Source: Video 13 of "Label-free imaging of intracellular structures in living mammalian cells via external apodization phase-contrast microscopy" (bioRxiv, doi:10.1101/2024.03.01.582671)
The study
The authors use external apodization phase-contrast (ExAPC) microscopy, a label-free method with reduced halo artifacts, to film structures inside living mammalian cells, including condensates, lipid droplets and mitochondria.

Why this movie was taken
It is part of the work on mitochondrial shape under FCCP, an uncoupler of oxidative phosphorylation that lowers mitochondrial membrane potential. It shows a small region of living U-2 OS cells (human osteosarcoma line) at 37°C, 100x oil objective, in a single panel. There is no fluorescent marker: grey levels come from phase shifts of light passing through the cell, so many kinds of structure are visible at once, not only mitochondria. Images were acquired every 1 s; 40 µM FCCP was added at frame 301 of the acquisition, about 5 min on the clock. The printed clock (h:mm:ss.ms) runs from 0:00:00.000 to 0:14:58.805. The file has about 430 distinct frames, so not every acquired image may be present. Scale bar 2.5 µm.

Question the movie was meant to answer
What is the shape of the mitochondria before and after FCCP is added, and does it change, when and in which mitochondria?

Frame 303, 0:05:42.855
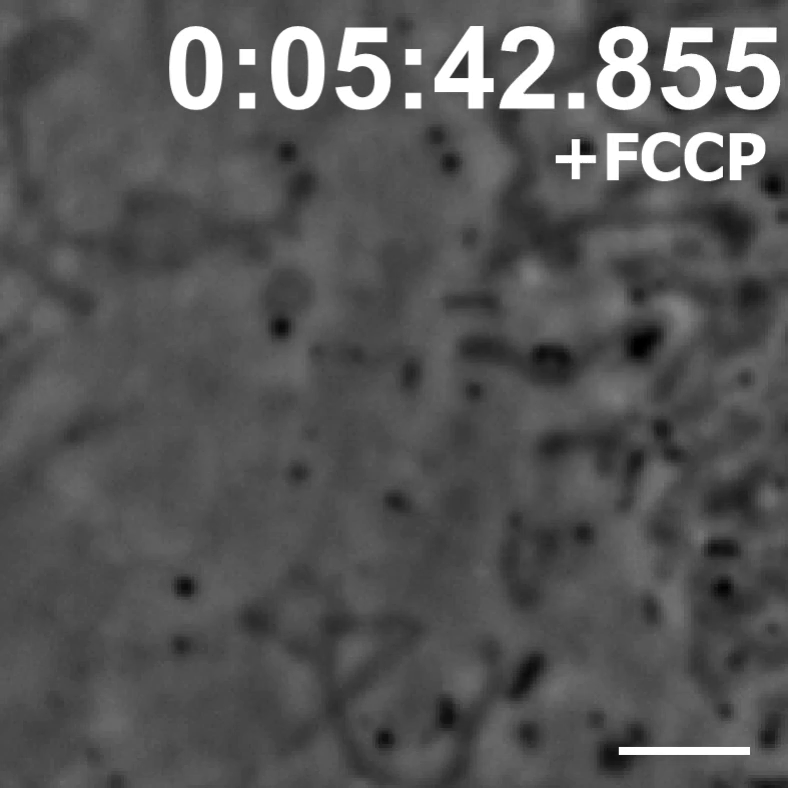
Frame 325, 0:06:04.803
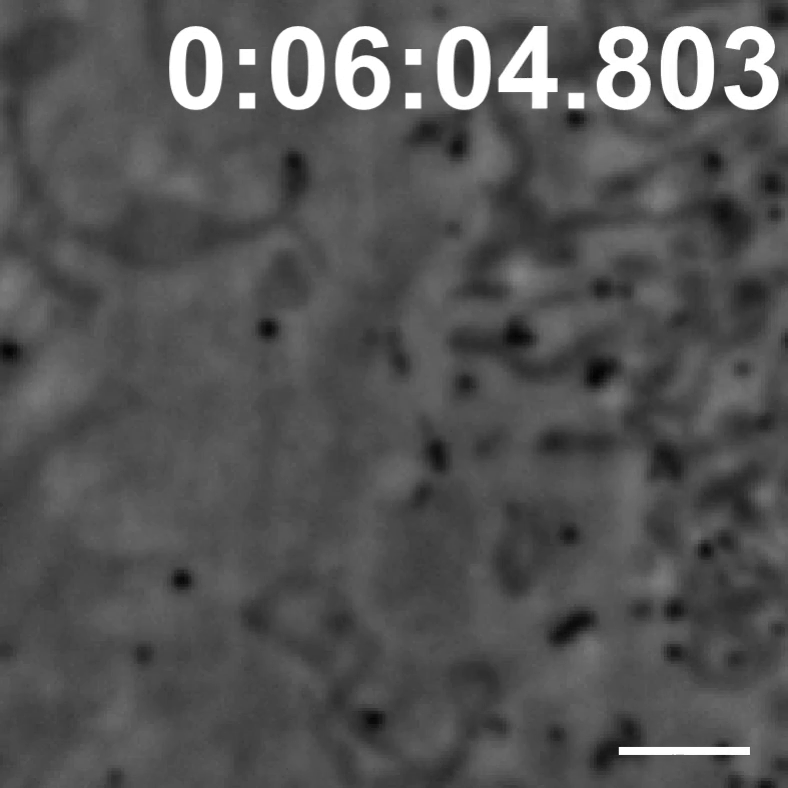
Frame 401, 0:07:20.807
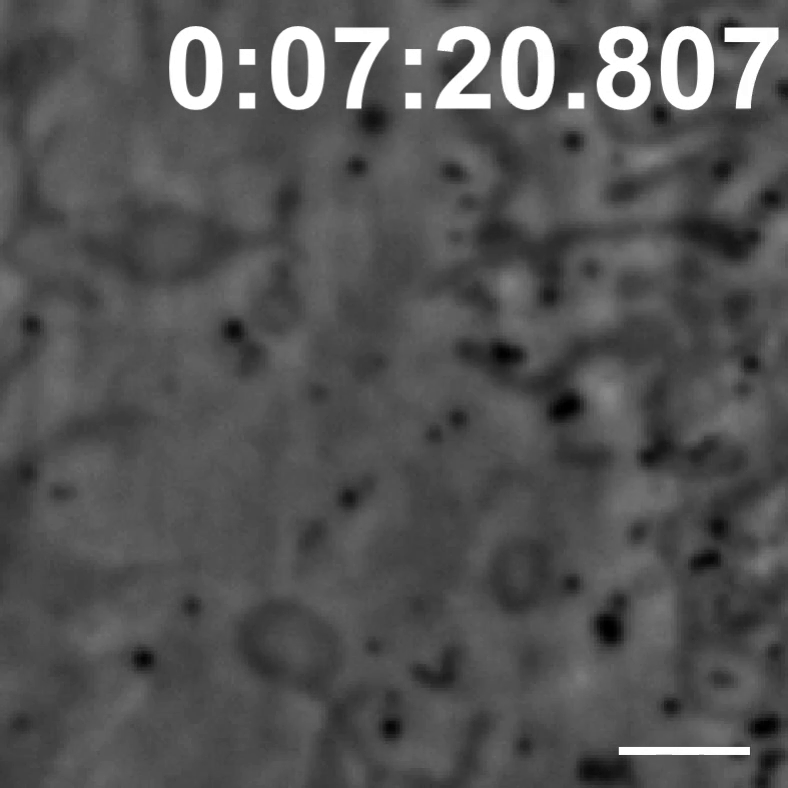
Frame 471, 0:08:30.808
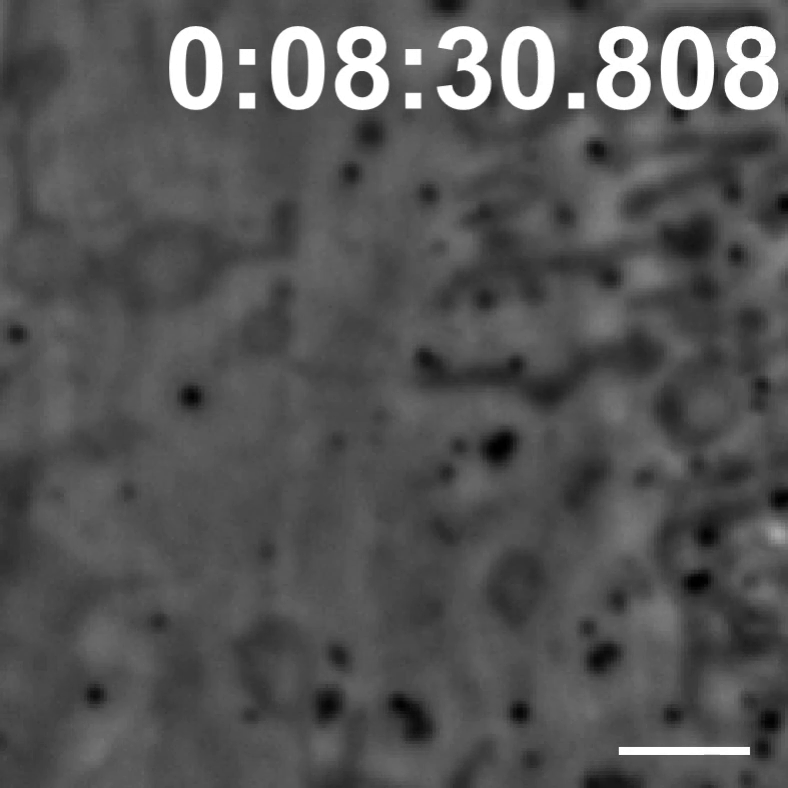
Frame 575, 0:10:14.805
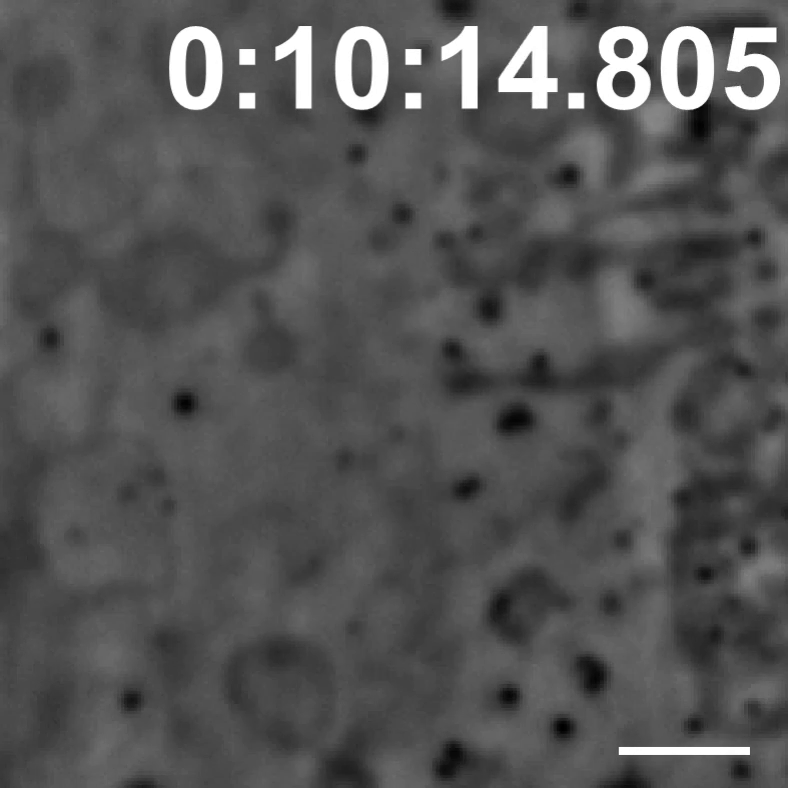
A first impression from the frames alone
Mitochondrial remodelling slows while dense bodies keep travelling. Frames: before FCCP, arms grow or withdraw by microns within seconds; after about 8 min the peripheral shapes stay nearly in place, yet dense dots still change position strongly between frames. My earlier notes put dot speed at about four-fifths of baseline. Known: kinesin and dynein need ATP, and many cultured tumour cells keep ATP up by glycolysis. Inference: global ATP loss alone fits poorly; mitochondria may lose motor or tubule-pulling attachment specifically. Wide bulbs also have more drag and change pattern less.

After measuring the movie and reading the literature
After FCCP, dense dots slow down too
In one filmed region of U-2 OS cells, the typical movement of the small dense dots roughly halved after the uncoupler FCCP was added, much as that of the mitochondria did, so the apparent split between stalled mitochondria and freely travelling dots is mostly lost when both are measured the same way.

This rests on one field in one U-2 OS movie, without a vehicle control, and the one other FCCP movie, in Hep3B, did not repeat it.

Before FCCP the thin edge is busy: narrow mitochondria send out arms, bend, join and withdraw over microns within tens of seconds. Afterwards they swell into bulbs joined by thin stalks, and between about 8 and 12 minutes these hardly move. The first reader saw that correctly. The other half of the claim, that dense dots carry on nearly as before, is not supported.

I detected dots in every stored frame, 2 s apart, and linked them. Comparing 71 tracks before with 92 after, median speed falls from 0.090 to 0.039 um/s (ratio 0.44, interval 0.35-0.52). In the thin left periphery, 29 against 23 tracks, the ratio is 0.50. A link-free measure agrees: the share of dots still within 0.23 um after 2 s rises from about 0.5 to 0.77-0.89. Straight runs over 1 um become two to three times rarer, 32 events before and 27 in the longer period after. Synthetic dots planted at known speeds are recovered equally before and after, so changed contrast is not the cause.

With one patch-matching method, median 10-s displacement falls to 0.58 of baseline for dots and 0.47 for mitochondria, and the ratio between them, 1.20, has an interval of 0.95-1.72. Not everything agrees. By means the dots fall only to 0.71 and mitochondria slow more, 1.36 [1.08-1.71]. Faint dots slow less, and the darkest dots are too few to decide. One skeleton measure showed no consistent mitochondrial slowing. A modest extra mitochondrial effect is therefore possible, though swelling could produce it, and size matching could not be done.

What is seen is that both classes slow in this field across the addition, which includes a 41-43 s gap. The cause is untested. Falling ATP, acidification, or the addition itself all remain; membrane potential falls within about a minute in other U-2 OS cells (Fig S4A). Hep3B dots did not slow, but they are few and the focus worsens.

Fig 6, Fig S4, the supplement and the text passages read, including the FEBS J version, report shape and potential, not organelle movement under FCCP. The nearest paper I opened found lower vesicle MSD in ATP-depleted Jurkat cells (PMC7514293). What remains is an ordinary effect in one more cell type and drug. It also cautions that dots still changing place between frames do not show that transport is unchanged.

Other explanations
1) Mitochondrion-specific loss of motors or tubule pulling with dots spared (first reader). For: dots still move; means give 1.36 [1.08-1.71] more slowing of mitochondria. Against: dot speed about halves and straight runs thin out; median ratio 1.20 [0.95-1.72]. As the sole effect 0.05; as a modest extra on top of shared slowing 0.35.
2) Cooling, flow or focus change from adding medium. For: coincides with the addition, partial late recovery, grey level changes, no vehicle movie. Against: lasts 9 min in a 37 C stage incubator; planted dots recovered equally; Hep3B dots did not slow after the same step, weak, a result that also counts against a general FCCP effect. 0.3.
3) Swelling: wide bulbs have more drag and less pattern to move; bulbs are already visible at frame 303. Could explain an extra mitochondrial part, not the dots. As a contributor 0.6.
4) Detection artefact from changed contrast. Unlikely for dots. It did spoil the skeleton measure.
5) Dots moving only by diffusion after FCCP. Not excluded: alpha near 0.9, slightly negative step correlation; the few straight runs could include linking errors.

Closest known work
Nearest: PMC7514293 (passages opened): label-free DIC tracking of vesicles in 12 Jurkat cells, MSD lower after ATP depletion with rotenone + 2-deoxyglucose. Same readout and direction; differs in cell, drugs, glycolysis also blocked, 30 min. Left as new: only the same direction of change in one U-2 OS field with FCCP in ordinary medium, mitochondria measured alongside. PMC12914761 (passages opened): published version of the source, morphology and potential. PMC5078996 (passages opened): vesicle-bound glycolysis can propel neuronal vesicles in vitro, a reason to expect sparing. PMC7478960 (abstract only): KIF5B-driven mitochondrial tubulation, like the baseline arms. PMC2515853 (abstract opening only): ATP supply and mitochondrial motility in neurons. No paper directly on vesicle motion under FCCP was found in nine searches that returned results; that does not show there is none.

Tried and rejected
Skeleton overlap of mitochondria at two thresholds: the first picks up background texture, the second flickers as contrast drops and did not show a consistent fall; both set aside in favour of patch matching. Whole-field phase correlation as drift reflects moving content. Linking limits 25-90 px: direction unchanged. Video 12 dots: too few, blurred. Size match not possible. A check (missing library) and a check (no searches left) gave nothing.

